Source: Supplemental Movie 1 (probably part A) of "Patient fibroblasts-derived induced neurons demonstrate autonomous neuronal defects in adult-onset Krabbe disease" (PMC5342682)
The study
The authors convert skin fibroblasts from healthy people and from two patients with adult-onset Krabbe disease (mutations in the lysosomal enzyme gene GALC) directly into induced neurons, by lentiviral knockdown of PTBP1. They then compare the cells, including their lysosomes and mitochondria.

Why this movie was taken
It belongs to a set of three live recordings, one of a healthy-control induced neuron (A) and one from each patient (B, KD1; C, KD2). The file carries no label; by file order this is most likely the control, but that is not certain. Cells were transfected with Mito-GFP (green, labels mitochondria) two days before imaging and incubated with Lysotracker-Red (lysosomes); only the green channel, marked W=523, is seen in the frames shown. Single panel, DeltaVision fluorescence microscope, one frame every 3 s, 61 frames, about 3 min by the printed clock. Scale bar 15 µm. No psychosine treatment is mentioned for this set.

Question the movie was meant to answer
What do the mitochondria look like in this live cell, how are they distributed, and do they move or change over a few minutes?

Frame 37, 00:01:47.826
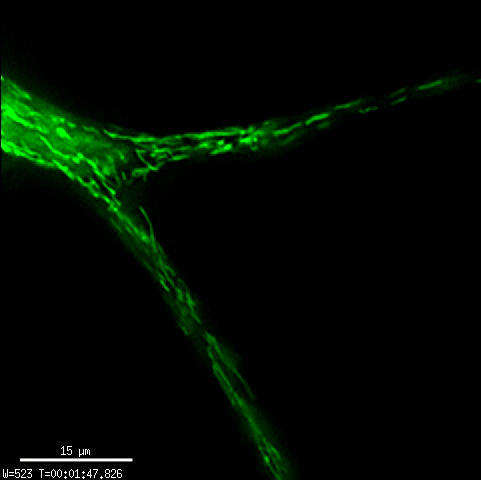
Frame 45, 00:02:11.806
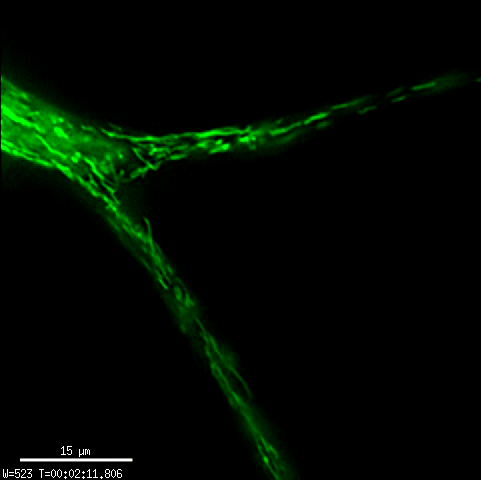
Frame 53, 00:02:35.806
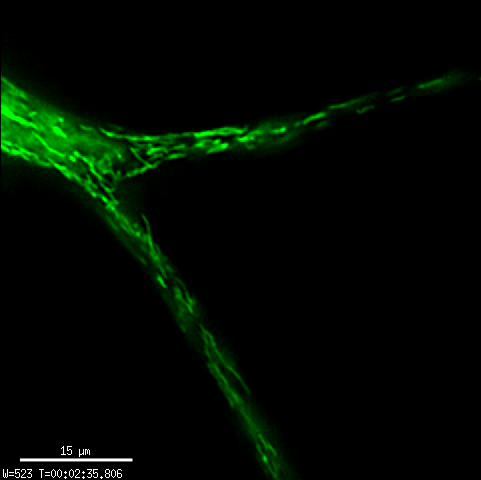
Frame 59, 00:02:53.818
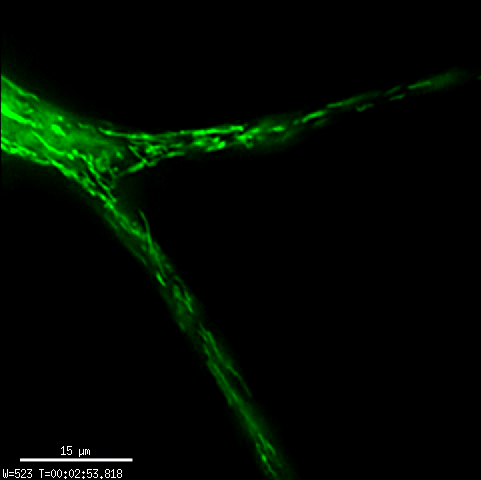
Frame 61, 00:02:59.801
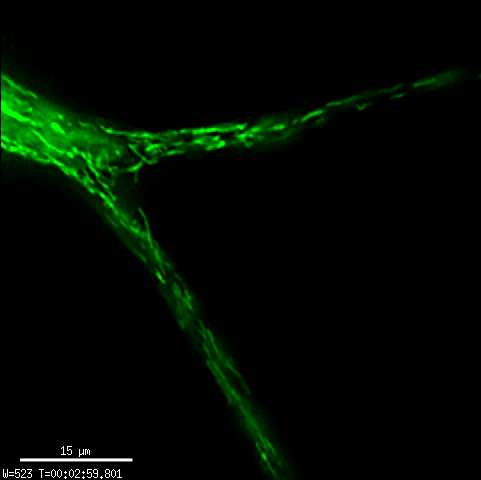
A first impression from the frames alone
A side branch appears twice at about the same place on one mitochondrion. Seen: a short spur points into the fork around frames 37-38 and fades later. A longer branch, about 1-1.5 µm, appears in the last frame from nearly the same part of the tubule once the roughly 1 µm shift of the cell is allowed for. Established: motors can pull thin tubules from mitochondria, and new branches often form where organelles or tracks cross. Inference: repeated budding at one place suggests a fixed local cue, such as a crossing microtubule, an ER or lysosome contact, or a motor cluster, rather than random protrusion. The notes mention the resemblance but not a persistent launch site.

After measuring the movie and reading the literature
Mitochondrion shows two brief side branches
In one live human induced neuron, a mitochondrion showed a short side branch and, about 75 seconds later, a longer one within about half a micrometre of the same place, but two events in one cell do not show that the place is special.

What cannot be decided comes first. A fixed launch site would need many events with microtubules and ER labelled. Here there are two events, in one cell, and the second exists only in the last frame. Cause is untested.

What is seen is real. On the mitochondrion lining the fork, a stub appears within one 3-second interval (frame 36), is longest at once, about 1 µm from the tubule axis, and shortens until gone by frames 48-49, about 35 s later. A second branch, about 1.5 µm long, is present in frame 61 and not in frame 60. Focus measures stay flat and no frame is repeated.

The cell shifted almost 1 µm in between. After registration the bases lie about 0.3-0.5 µm apart, with an error of a pixel or more. That passes the reader's 1 µm test. But the visible tubule is only 3.3 µm long, so two random bases would fall within 0.5 µm about 28% of the time (calculated). 'Nearby' is shown; 'a persistent site' is not.

The paired lysosome movie is in the supplement and is the same cell (r=0.998). A lysosome was near the branch tip in one of two events. During the first spur the bright lysosome was 2 µm away and local red was near zero, against a common lysosome cue. Between frames 59 and 60 a lysosome made the largest of 37 steps, 1.17 µm towards the tubule, and in frame 61 it lay 0.33 µm from the new tip. Against reading cause into this: it was still about 1.9 µm from the tubule in frame 60 with no branch; an earlier 0.5 µm excursion at frame 52 produced none; a fainter second spot vanishes at frame 60, so identity is not certain; and the match was picked afterwards.

Other shapes fit too. In frames 1-16 a mitochondrial end lay close to the later spur base, so a branch may be the free end of an overlapping mitochondrion. A ring forms as the spur appears, as buckling would give.

One other cell, partly viewed, showed no repeat (0 of 1). The third recording was not opened.

The source paper reports mitochondrial shape and speed, not side branches (text; Figure 6; supplement). Fast extension and retraction of side tubules is already known as dynamic tubulation (PMC7478960), and pulling can cause it (PMC10998583). What is left is one modest example in a human induced neuron.

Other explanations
SHAPES, exclusive with the best reading: (a) free end of a second overlapping mitochondrion peeling off, about 20%. For: in f1-16 a bright end lies by eye at registered x 137-143, y 168-171, close to the later spur base, with a fainter blurred segment beyond; in f61 the branch looks nearly continuous with the limb to the crossing tubule. Against: from about f20 the tubule looks continuous, which cannot separate fusion from overlap. (b) Buckling of a slack tubule, about 12%. For: left part thins f32-35, segment thickens and a ring shows f37-50 as the spur appears. Against: no ring at f61. (c) Focus change or a separate mitochondrion swinging into focus, about 8%. For: f36 slightly fuzzy. Against: flat sharpness, no precursor in f60. PLACE, separately: chance nearness about 70%; persistent local cue about 30% (for: same side, 0.3-0.5 µm; against: n=2, 28% chance level, different lysosome setting). A lysosome as the cue for both is not supported (present in 1 of 2); Lysotracker-negative vesicles are untested.

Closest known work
Nearest: PMC7478960 (opened). Thin tubules rapidly extend from the tip or side of mitochondria and retract, driven by KIF5B; in COS-7 cells 90% of events (n=51) start at ER contacts and 72% (n=59) within 1 µm of nucleoids. Same: fast side tubule, retraction, local initiation sites. Differs: COS-7, ER and nucleoids labelled; in passages read, no test of repeated launches from one site. It cites Wang 2015, which I did not open. PMC10998583 (opened): pulling force draws thin tubules that divide or retract; optogenetic. PMC7985376 (opened): mitochondria-lysosome contacts in soma, axons and dendrites of human neurons; no side-branch launching in passages read. PMC8429648 (abstract only): lysosomes recruited to division sites. LEFT AS NEW: only one example, in one human induced neuron, of two branches at nearby places, the second ending by a lysosome.

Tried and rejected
Focus change as cause (sharpness flat). Repeated or spliced frames. Lysosome as the cue for both events: 1 of 2. Attachment point of the earlier long fork mitochondrion that slid away at f27-35: its upper end lay near registered x 120-125, about 20 px (2.7 µm) from the spur base. Not run: a count of spurs along all other mitochondria in these cells, which would give a true chance rate; a null for lysosome-tip nearness; the third recording. Ten title-and-abstract searches found no report of repeated tubulation from one mitochondrial site; this is weak evidence of absence.

